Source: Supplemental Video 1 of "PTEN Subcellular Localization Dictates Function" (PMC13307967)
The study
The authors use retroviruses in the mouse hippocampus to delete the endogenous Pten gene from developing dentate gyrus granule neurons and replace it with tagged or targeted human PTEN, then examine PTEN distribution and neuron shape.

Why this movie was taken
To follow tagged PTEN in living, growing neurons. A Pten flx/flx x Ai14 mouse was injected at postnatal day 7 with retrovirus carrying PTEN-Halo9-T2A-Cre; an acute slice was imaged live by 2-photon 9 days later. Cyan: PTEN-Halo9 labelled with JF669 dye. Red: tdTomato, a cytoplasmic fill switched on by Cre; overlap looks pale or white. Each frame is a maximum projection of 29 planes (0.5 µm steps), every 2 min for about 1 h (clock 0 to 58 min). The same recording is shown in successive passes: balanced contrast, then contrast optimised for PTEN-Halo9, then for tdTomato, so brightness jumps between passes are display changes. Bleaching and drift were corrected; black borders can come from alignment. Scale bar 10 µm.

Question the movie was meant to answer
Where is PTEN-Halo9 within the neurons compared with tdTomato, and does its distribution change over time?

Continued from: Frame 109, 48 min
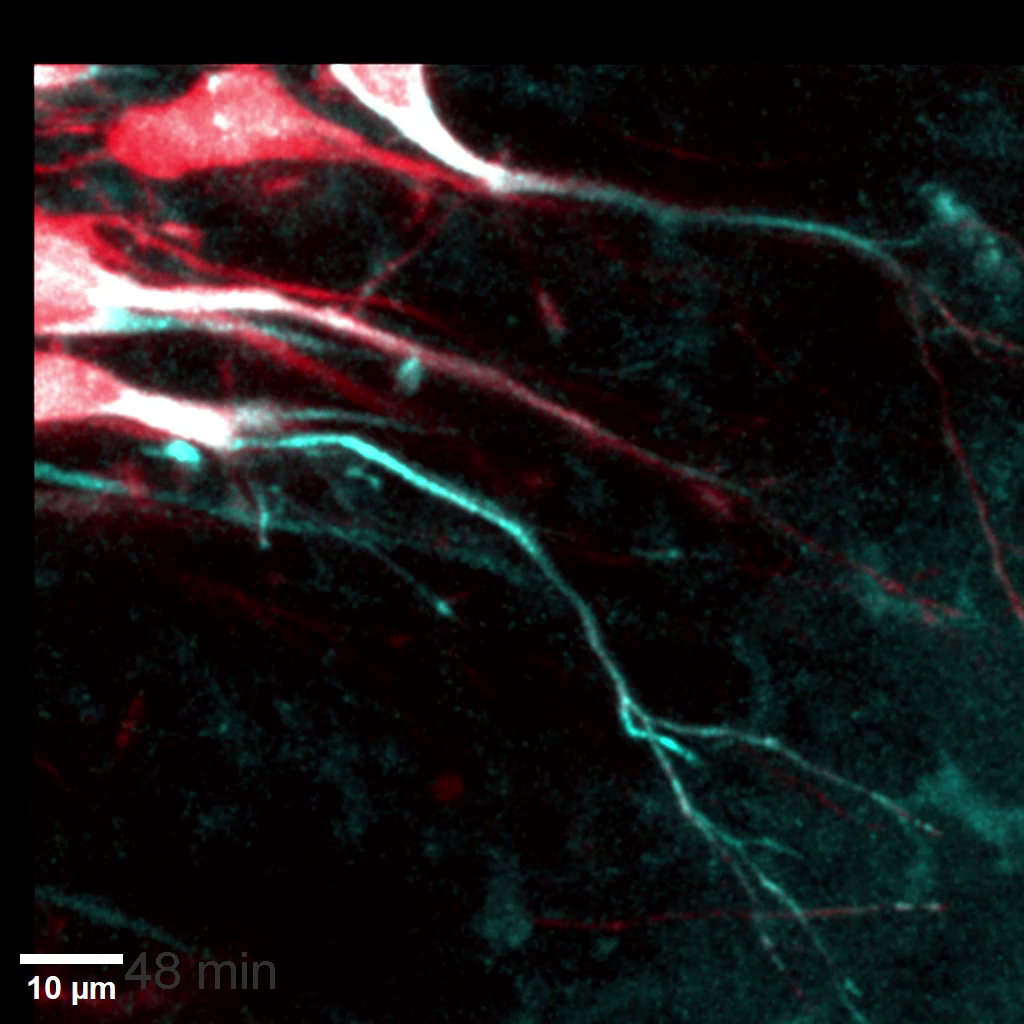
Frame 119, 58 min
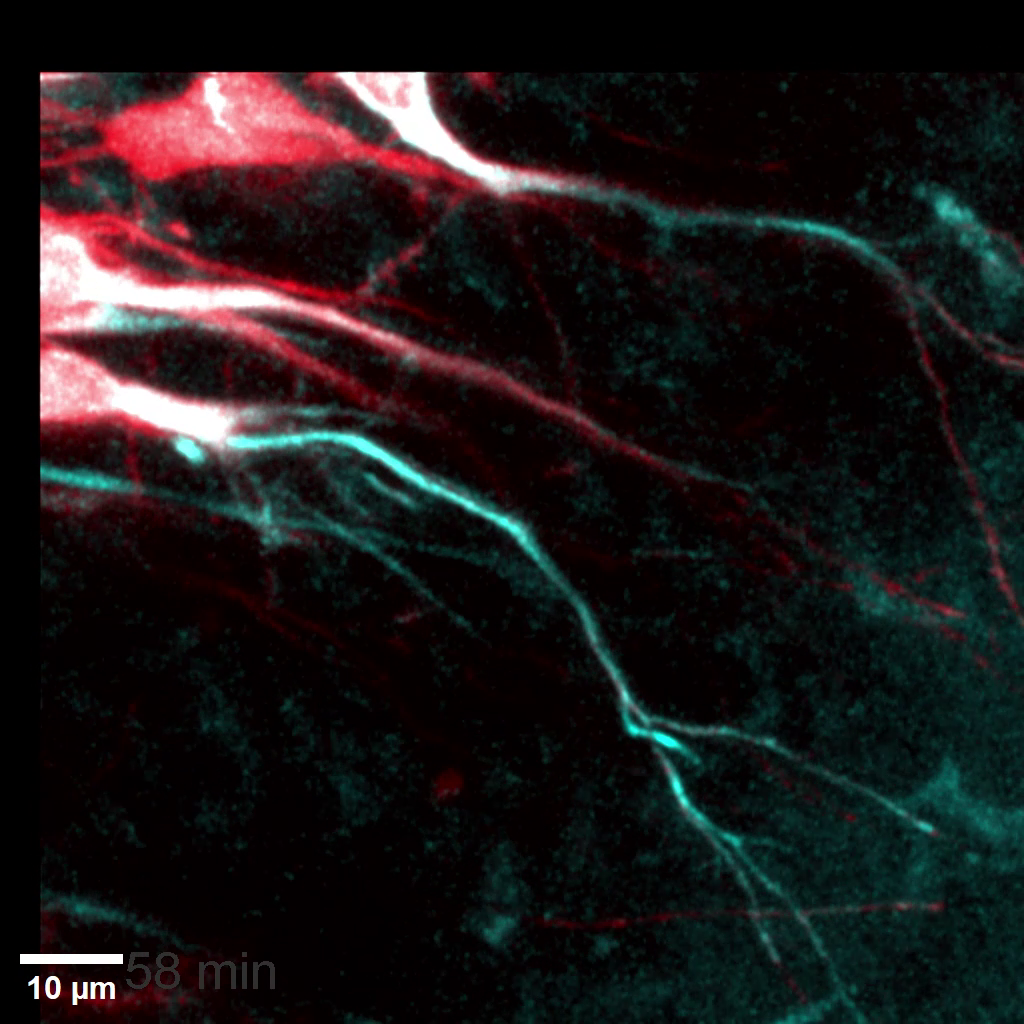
The neurons end the hour with their main dendrites intact and PTEN-Halo9 still concentrated in the long dendrite's shaft, while the finer processes keep changing. The PTEN-rich bulb beside the paired trunk shrinks from about 52 min and is nearly gone by 58 min. After losing its link it may have finished retracting, although it could also have left the imaged depth, since PTEN signal strengthens in an upper soma at the same time. Beneath the long dendrite, scattered PTEN spots join into a lengthening thread that is as PTEN-rich as the shaft, probably one of its twigs growing or filling.

Fine-process accumulations keep changing within minutes. The hanging process loses its compact tip as strands splay from it, and a spot on the neighbouring thin process gives way to an even thread. Beyond the branch point, beads smooth out, while the proximal daughter branch brightens, dims and brightens again, with tdTomato fluctuating alongside, so PTEN delivery is not established. The descending process beneath the uppermost dendrite still carries mainly tdTomato, so a new protrusion need not gather PTEN.

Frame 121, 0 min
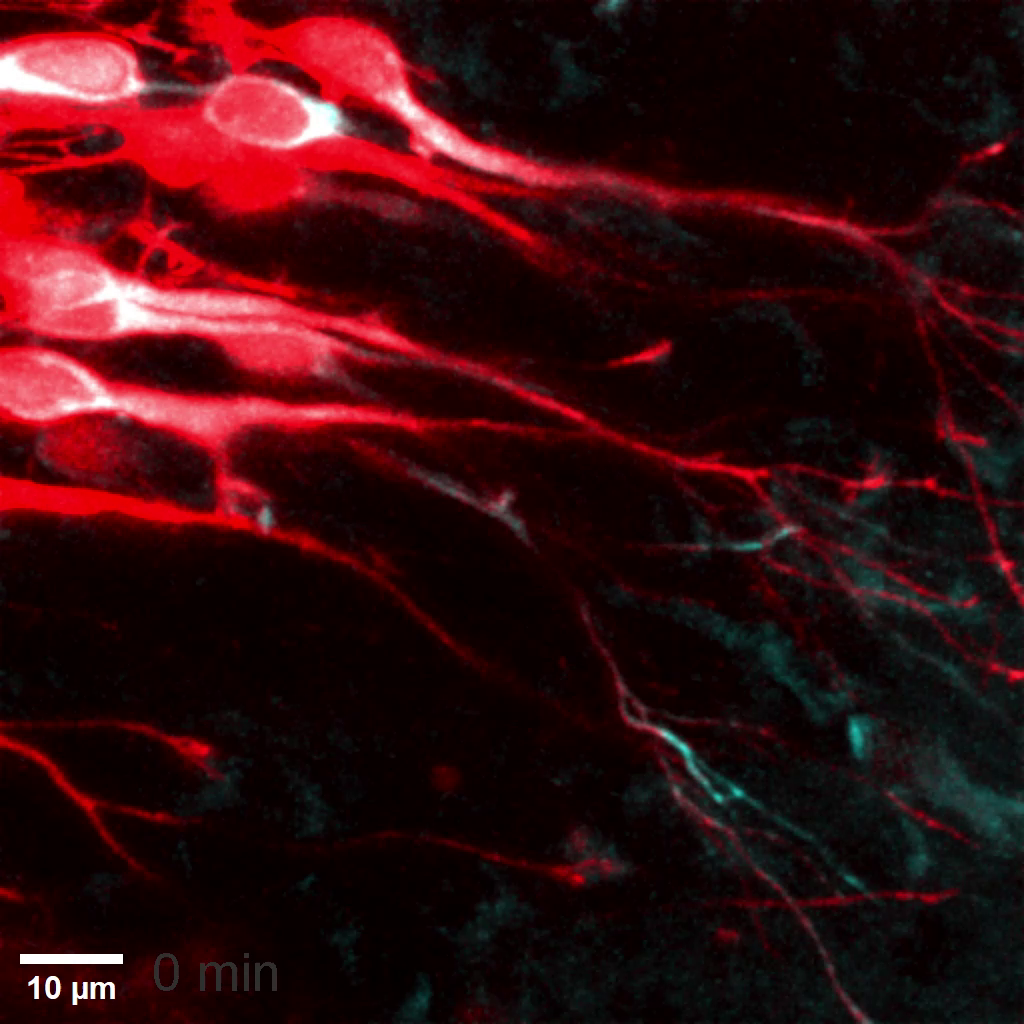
The recording has restarted with tdTomato weighted, so the neurons have not reversed; this display instead shows which processes share a cytoplasm. The paired and lower trunks run continuously from PTEN-rimmed somata into branched dendrites. Several fine branches end in flared, probably growth-cone-like tips with little detectable PTEN-Halo9, in line with my reading that exploring tips need not gather PTEN.

The hanging process has a tdTomato-filled stalk rooted in the lower trunk and a small PTEN-rich cap, which favours uneven PTEN within one process, though a touching neighbour could still mimic it. The long dendrite itself carries several times more PTEN per tdTomato than the paired and lower trunks, so it probably belongs to a different neuron with a high PTEN level. Beyond its branch point, the PTEN-rich segment stays tdTomato-poor and lies beside a thinner tdTomato-filled strand. It may be a separate daughter branch, or a neighbour's process.

The two faint somata beneath the paired and lower trunks clearly contain tdTomato, especially the one beneath the paired trunk, so neither is an obvious tdTomato-poor parent for the PTEN-rich processes.

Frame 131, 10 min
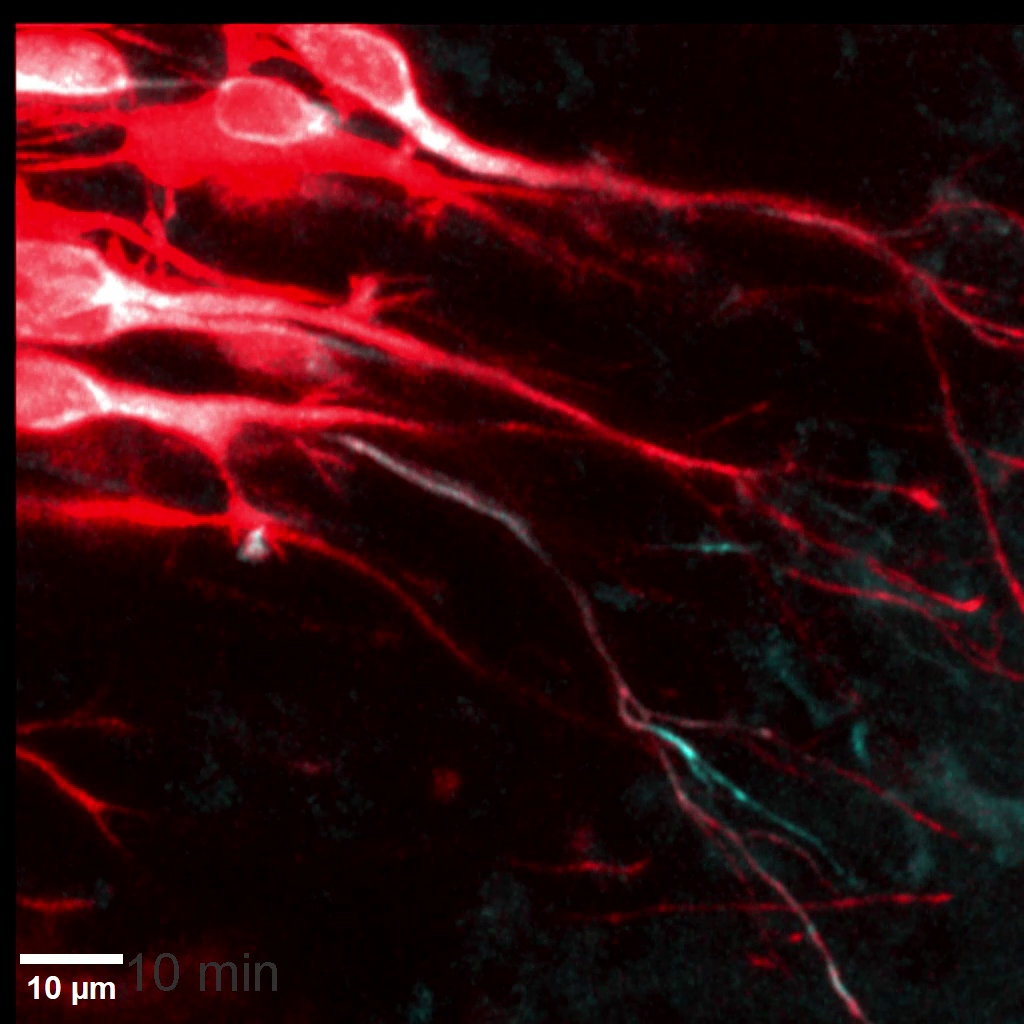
The neurons are exploring with protrusions that cytoplasm fills quickly, while PTEN-Halo9 is left unevenly distributed among them. On the upper paired trunk, a short tdTomato-filled spike is present by 2 min and throws out a fine filament about 7 µm long at 4 min; that filament is withdrawn while the spike thickens and rises at 6-8 min, and new fine tips split from it by 10 min. Small tdTomato-rich sprays also appear beside the lower trunk at 8-10 min, with little PTEN. This speed and branching suggest actin-driven filopodia.

The hanging process broadens at its tdTomato-filled foot and puts out short spikes, while its PTEN-rich cap enlarges next to them. PTEN there is not simply following cytoplasmic volume, so binding or local retention is possible, as is an overlapping neighbour.

The long dendrite's side twig, which carries both markers, shrinks into the shaft by 10 min. Beyond the branch point, the PTEN-rich segment remains tdTomato-poor. The flared tip below the uppermost dendrite thins and vanishes, but the thick dendrite and a faint soma also dim, so a depth shift could explain that loss.

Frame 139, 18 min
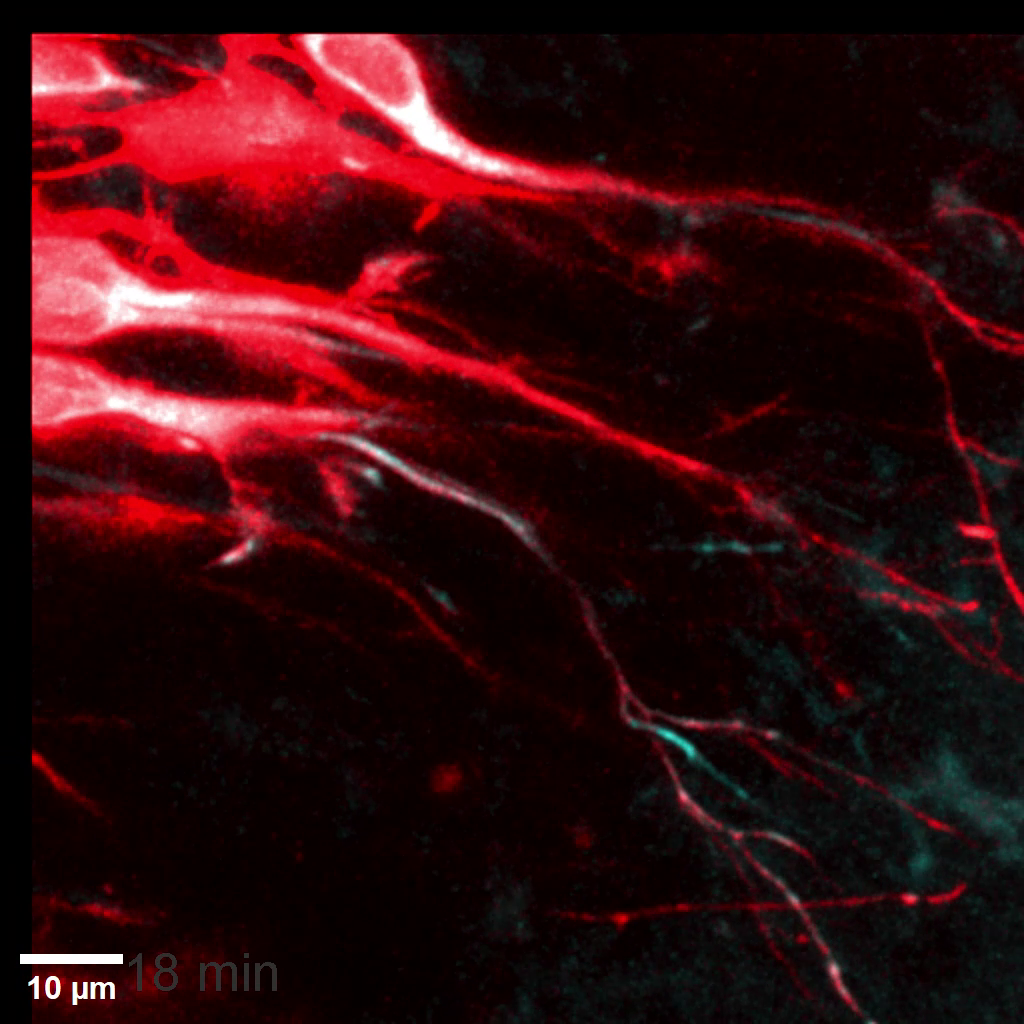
The neurons keep turning thin protrusions into broader, exploratory endings, and PTEN-Halo9 fills them unevenly. On the upper paired trunk, the stub loses its fine tips, compacts by 14 min and then fans outward into several fingers. PTEN is in the stub throughout, at a proportion to tdTomato close to the parent trunk's, and by 18 min sits mainly along one side of the fan. A flared tip near the uppermost dendrite's descending branch advances about 6 µm in 8 min and reaches it in projection, carrying tdTomato and little PTEN, like a growth cone.

The spray beside the lower trunk thickens into a wedge by 14 min, and a small PTEN-rich spot appears at its flank, just beneath the long dendrite, at 16-18 min. This spot is separate from the larger bulb emerging under the lower trunk some 15 µm nearer the soma, and it is as PTEN-rich as the long dendrite, so it may be a twig of that dendrite lying against the spray. The hanging process's cap stretches into an oblique streak after 14 min.

The dimming thick dendrite and the vanishing soma rim again suggest a depth shift, so PTEN's shortening beyond the branch point need not be retraction.

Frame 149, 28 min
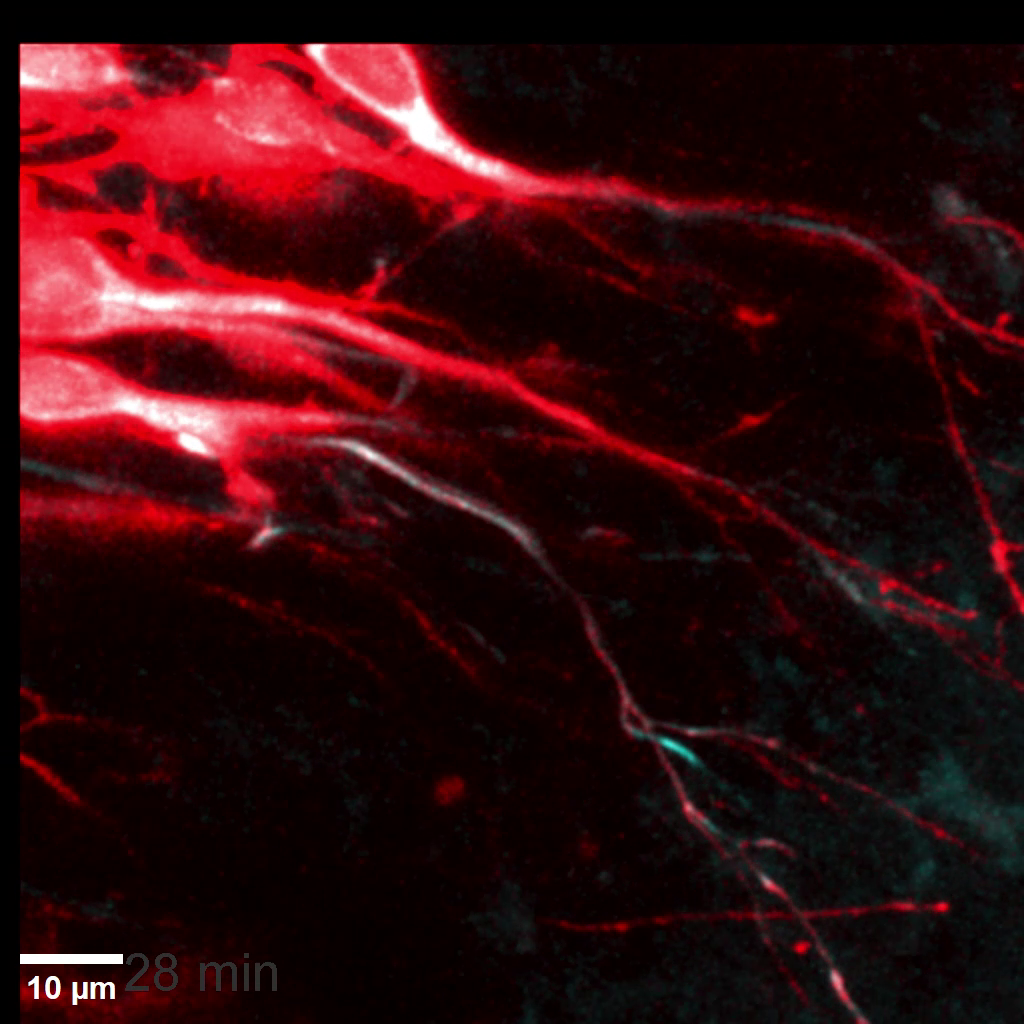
The paired trunk's stub now turns its exploratory fan into one long process, and only a little PTEN-Halo9 follows the growing arm. By 20-22 min a tdTomato-filled arm bridges the gap to the uppermost dendrite, its bulk shifting outward at about 1 µm/min, then thins to a thread by 28 min. That dendrite already had a short spike pointing into the gap at 18 min, so the bridge may be two protrusions meeting, and contact is seen only in projection. PTEN is faint in the arm and weaker by 24 min. A small hook beside it at 22 min instead holds about twice as much PTEN per tdTomato as the trunk, then dwindles to a remnant. Hook and arm are probably sibling branches.

The spray under the lower trunk splays into fingers at 20-22 min and then fades. At 28 min the sample shifts abruptly, and the hanging process's stalk then looks swollen with tdTomato while PTEN stays highest at its tip. The stalk holds PTEN in the same low proportion as the lower trunk, so the tip is either a separate compartment or a touching process from another cell. The PTEN-rich twig reaches the paired trunk by 24-26 min with little tdTomato. The PTEN rim returning in an upper soma fits the depth change at 28 min.

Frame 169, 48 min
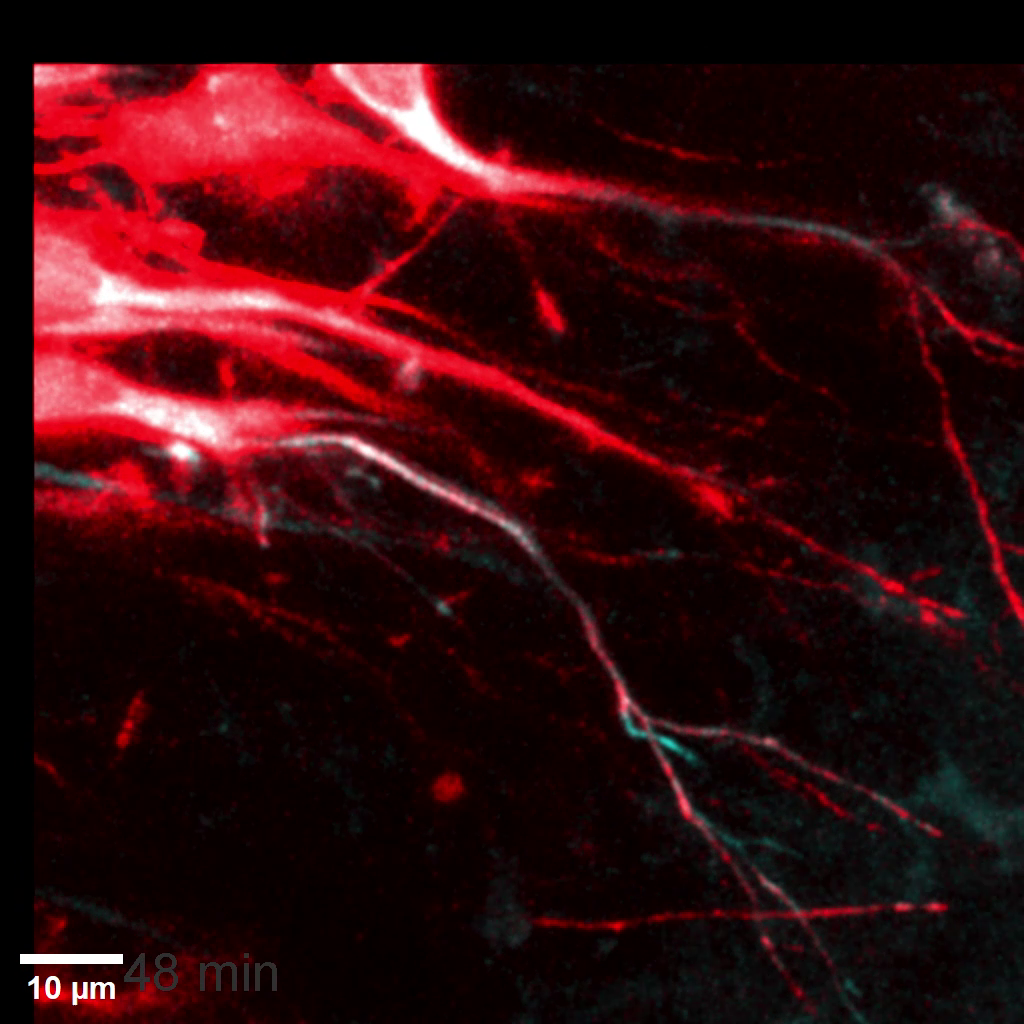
The granule neurons' exploratory protrusions shift cytoplasm along themselves, and PTEN-Halo9 travels with it at low level. The hanging process's tdTomato-swollen stalk sends out a wedge at 32-36 min that separates and moves about 9 µm farther by 40 min, near 1.5 µm/min, before vanishing by 44 min, so it was probably a side branch or growth-cone-like swelling leaving the stalk, unless drift hid it. Wedge and stalk hold PTEN in nearly the lower trunk's proportion, whereas the PTEN-rich knob at the tip stays behind and becomes a thread.

The thread bridging the paired trunk to the uppermost dendrite stays continuous. A swelling starts at its trunk end at 34 min and reaches its upper end by 40-42 min, near 1.3 µm/min, with faint PTEN moving along. Growth-cone-like actin waves in cultured hippocampal neurons travel at 2-3 µm/min (PMC4805541), so this is probably the same behaviour, slower. The other process below the uppermost dendrite advances with a blunt, PTEN-poor tip on a faint stalk, like a growth cone.

Beyond the branch point, the tdTomato-poor PTEN segment persists and reaches back to the fork. A farther side twig loses tdTomato but keeps some PTEN after 38 min, so one process may change its marker ratio, unless a neighbour overlaps it.

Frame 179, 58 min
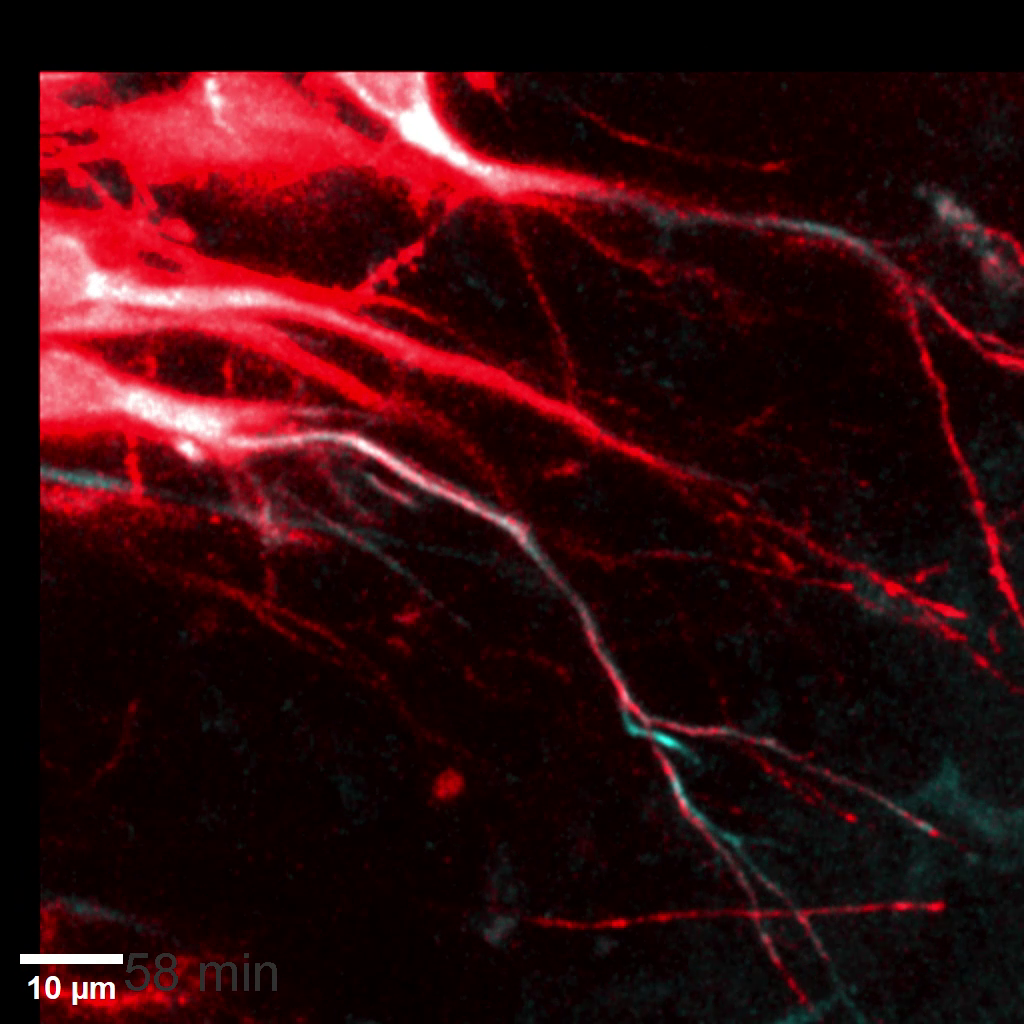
The neurons finish the hour by moving cytoplasm along existing fine processes, while PTEN-Halo9 shows little matching movement. On the thread bridging the paired trunk to the uppermost dendrite, a tdTomato-rich spur forms at the trunk end by 50 min, moves up as a spiny knot at 52-56 min and leaves the lower part thick and barbed by 58 min; PTEN in it is faint and proportionally lower than in the trunk. A swelling farther along the paired trunk appears to move outward too, near 1 µm/min at first. Both resemble the actin-driven, growth-cone-like waves described in cultured hippocampal neurons (PMC4805541), though slower.

The growth cone below the uppermost dendrite loses its blunt tip after 52 min and becomes a PTEN-poor thread reaching the paired trunk in projection. The twig beneath the long dendrite, by contrast, lengthens carrying both markers, with PTEN as rich as in its presumed parent shaft.

Beyond the branch point, the tdTomato-filled daughter branch fluctuates in PTEN from frame to frame, and tdTomato fluctuates with it, so redistribution of PTEN within it is not established. The neighbouring tdTomato-poor segment persists, its origin still unresolved.

